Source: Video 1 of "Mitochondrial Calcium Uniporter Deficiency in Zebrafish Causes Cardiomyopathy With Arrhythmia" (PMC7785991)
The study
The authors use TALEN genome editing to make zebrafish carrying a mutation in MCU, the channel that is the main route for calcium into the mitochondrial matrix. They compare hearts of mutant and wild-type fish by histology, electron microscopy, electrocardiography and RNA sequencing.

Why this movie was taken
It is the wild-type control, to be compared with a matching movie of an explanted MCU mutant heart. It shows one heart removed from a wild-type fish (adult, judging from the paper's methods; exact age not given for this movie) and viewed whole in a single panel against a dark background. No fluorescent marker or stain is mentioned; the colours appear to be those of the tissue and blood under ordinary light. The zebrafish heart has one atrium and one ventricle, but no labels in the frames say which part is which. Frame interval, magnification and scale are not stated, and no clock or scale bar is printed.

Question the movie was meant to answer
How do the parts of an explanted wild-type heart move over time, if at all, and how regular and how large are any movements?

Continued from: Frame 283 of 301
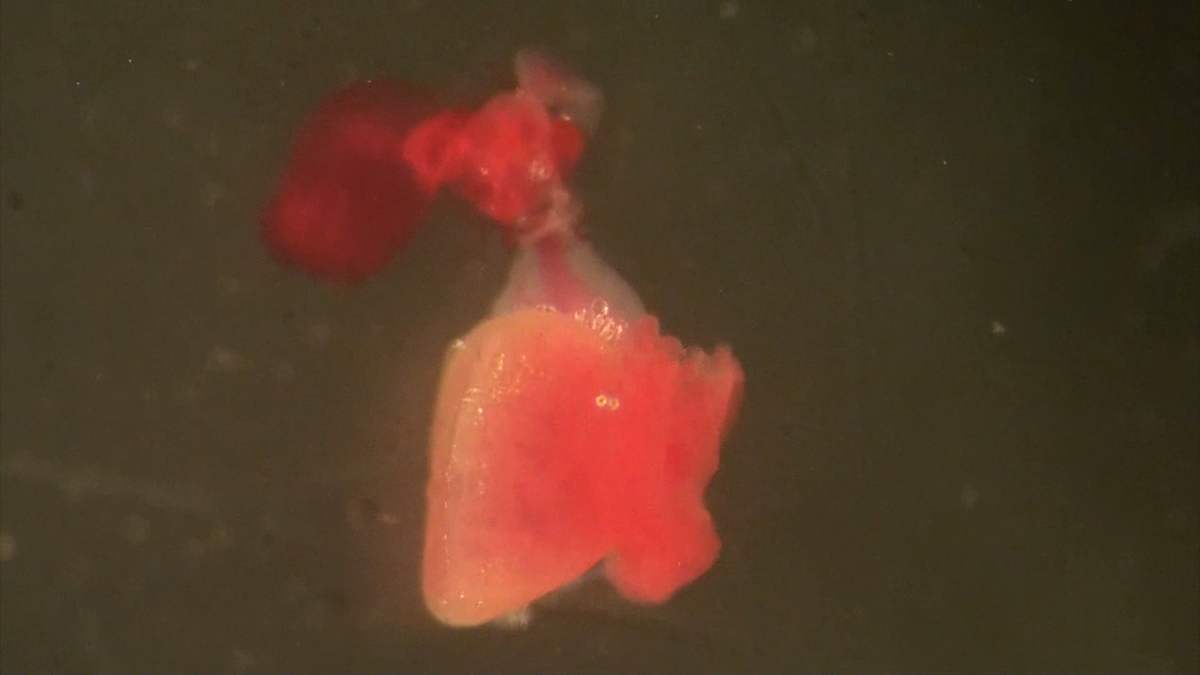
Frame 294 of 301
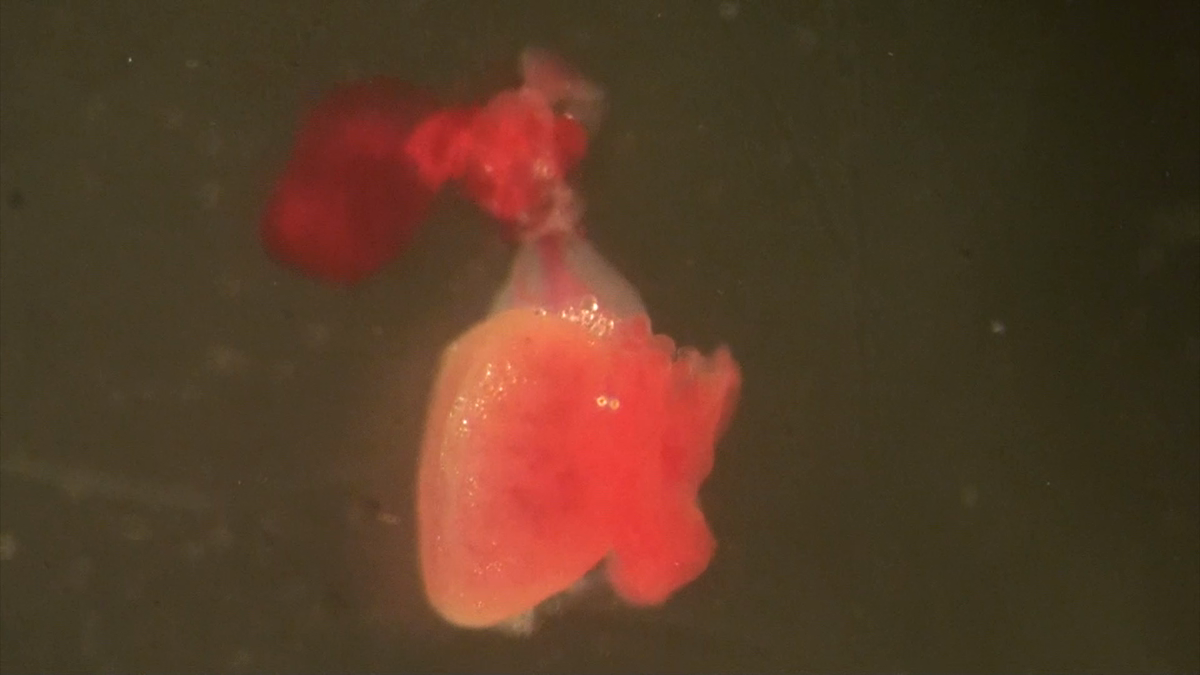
The ventricle relaxes from its ninth beat as it did from earlier ones, so recovery stays repeatable through the last full beat this movie can show. Its outer wall stays drawn in through about frame 285, is half recovered by 288 and back at its resting line by 290 to 291, about 18 frames after atrial onset, then barely moves to 294. The central patches darken again, probably as crossbridges release and blood spreads back between the slackening muscle strands.

The atrium stays spread while its lower lobe's outer edge drifts inward. The notch between that lobe and the ventricle shifts slightly the same way, so tilting or displacement of the lobe now seems likelier than emptying alone.

At about 34 frames per cycle, the tenth beat falls due after frame 301. The mutant can therefore be compared with nine regular, coupled beats in which ventricular wall movement is only a small fraction of chamber width. That excursion may underestimate normal pumping, since this heart has no venous filling pressure.

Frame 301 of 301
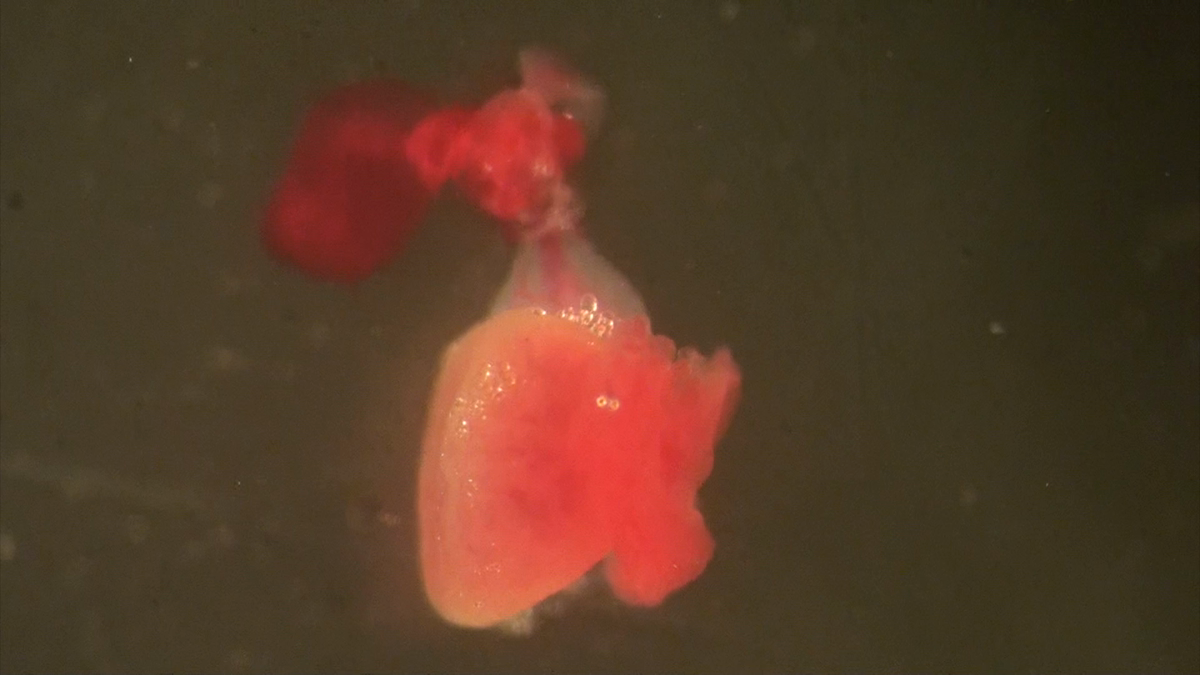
The heart finishes filling out and rests in its ninth diastole, and no tenth beat begins before the movie ends. The ventricle's rounded outer wall barely moves after frame 294 and its dark central patches persist, while the atrium's lower lobe drifts only slightly inward. This fits myocytes that have cleared most of their contraction-triggering calcium, with pacemaker cells probably depolarizing toward threshold. The ninth atrial beat began near frame 273, so at about 34 frames per cycle the silence is expected.

Across the movie, the wild-type heart shows nine atrial contractions, each followed by a ventricular one, with no visible dropped beat or loss of strength. Intact MCU accompanies this steady rhythm, but only the mutant comparison can test whether MCU matters for it. Wall motion also cannot report mitochondrial calcium or ejected volume, and without a time scale, beats per minute remain unknown.

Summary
The isolated wild-type heart drives itself. With nerves cut and no venous return, its own pacemaker, probably at the venous inlet, triggers nine atrial contractions peaking near frames 4, 37, 71, 105, 139, 173, 207, 241 and 275. The atrium shortens and re-spreads within about 7 frames. The ventricle's outer wall first bulges as the atrium squeezes, then reverses within about two frames of atrial onset and is already moving inward while the atrium is shortest. The chambers therefore overlap briefly, as expected if the atrioventricular canal delays the impulse only a little. The wall stays largely drawn in for about 11 frames and regains its resting line about 18 frames after atrial onset. Both chambers then rest until the next beat.

Dark central ventricular patches fade in contraction and return in relaxation, probably as blood is displaced and re-enters between muscle strands. Myocytes probably release and clear calcium similarly each cycle, supported by enough ATP. By frame 301 the heart rests in its ninth diastole. Neither calcium nor mitochondrial uptake through MCU is visible, so their roles here are inferred.

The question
The movie answers this clearly for relative timing and only partly for size. Atrium and ventricle contract in sequence, one-to-one, as frames 35–46, 69–79, 137–148 and 238–250 show. The eight intervals between atrial onsets run from 33.4 to 34.4 frames (mean 33.9, standard deviation 0.3, about 1%), with no dropped or extra beats. The lower atrial lobe rises by about 10% of atrial length in every beat, and the end beside the bulbus moves down by a similar amount, so the atrium shortens by roughly a fifth. The ventricle's outer wall travels about 5% of its width from most bulged to most drawn in, about a third of which is the bulge made during the atrial squeeze. Its length changes by about 2%. All are rough two-dimensional estimates. The excursions do not shrink over nine beats, although the resting lower lobe creeps inward slowly, as if the heart is settling. Beats per minute, absolute size and ejected volume cannot be obtained. One heart also cannot define wild-type variation or an MCU effect.

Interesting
First, the atrium's lower lobe contracts and relaxes before lobes beside the bulbus in every beat. Its lead at onset is under one frame, which line-by-line image capture could partly create, but it re-spreads one to two frames earlier. Activation may spread toward the bulbus, but attachment or load could produce this order. Confidence in the order is high for release, and low to moderate for the cause; optical voltage mapping with the venous inlet identified would test it.

Second, the ventricle bulges slightly and its dark patches deepen during atrial squeeze (frames 104, 206, 274). Filling is likely, since in living adult zebrafish most ventricular inflow comes with atrial contraction [PMC5278526]. Confidence is moderate, because darkening is strongest beside the atrium, where pushing or bunching of the atrial wall could contribute. Tracking blood cells or beads across the valve, or comparing hearts with atrial contraction blocked, would separate these.

Third, ventricular wall motion is small, yet the blood column inside the bulbus widens slightly, by about 3–14%, during each ventricular contraction and narrows again afterwards, without the bulbus swelling as a whole. A small ejection or to-and-fro flow would explain this, but movement of the ventricular base could also distort the column. The unfilled ventricle may work at low preload, or shortening may be hidden along the viewing axis. Confidence is high that visible motion is small, but low to moderate that blood is ejected. Perfusing the heart at controlled filling pressures while imaging from two angles and measuring outflow would test both.

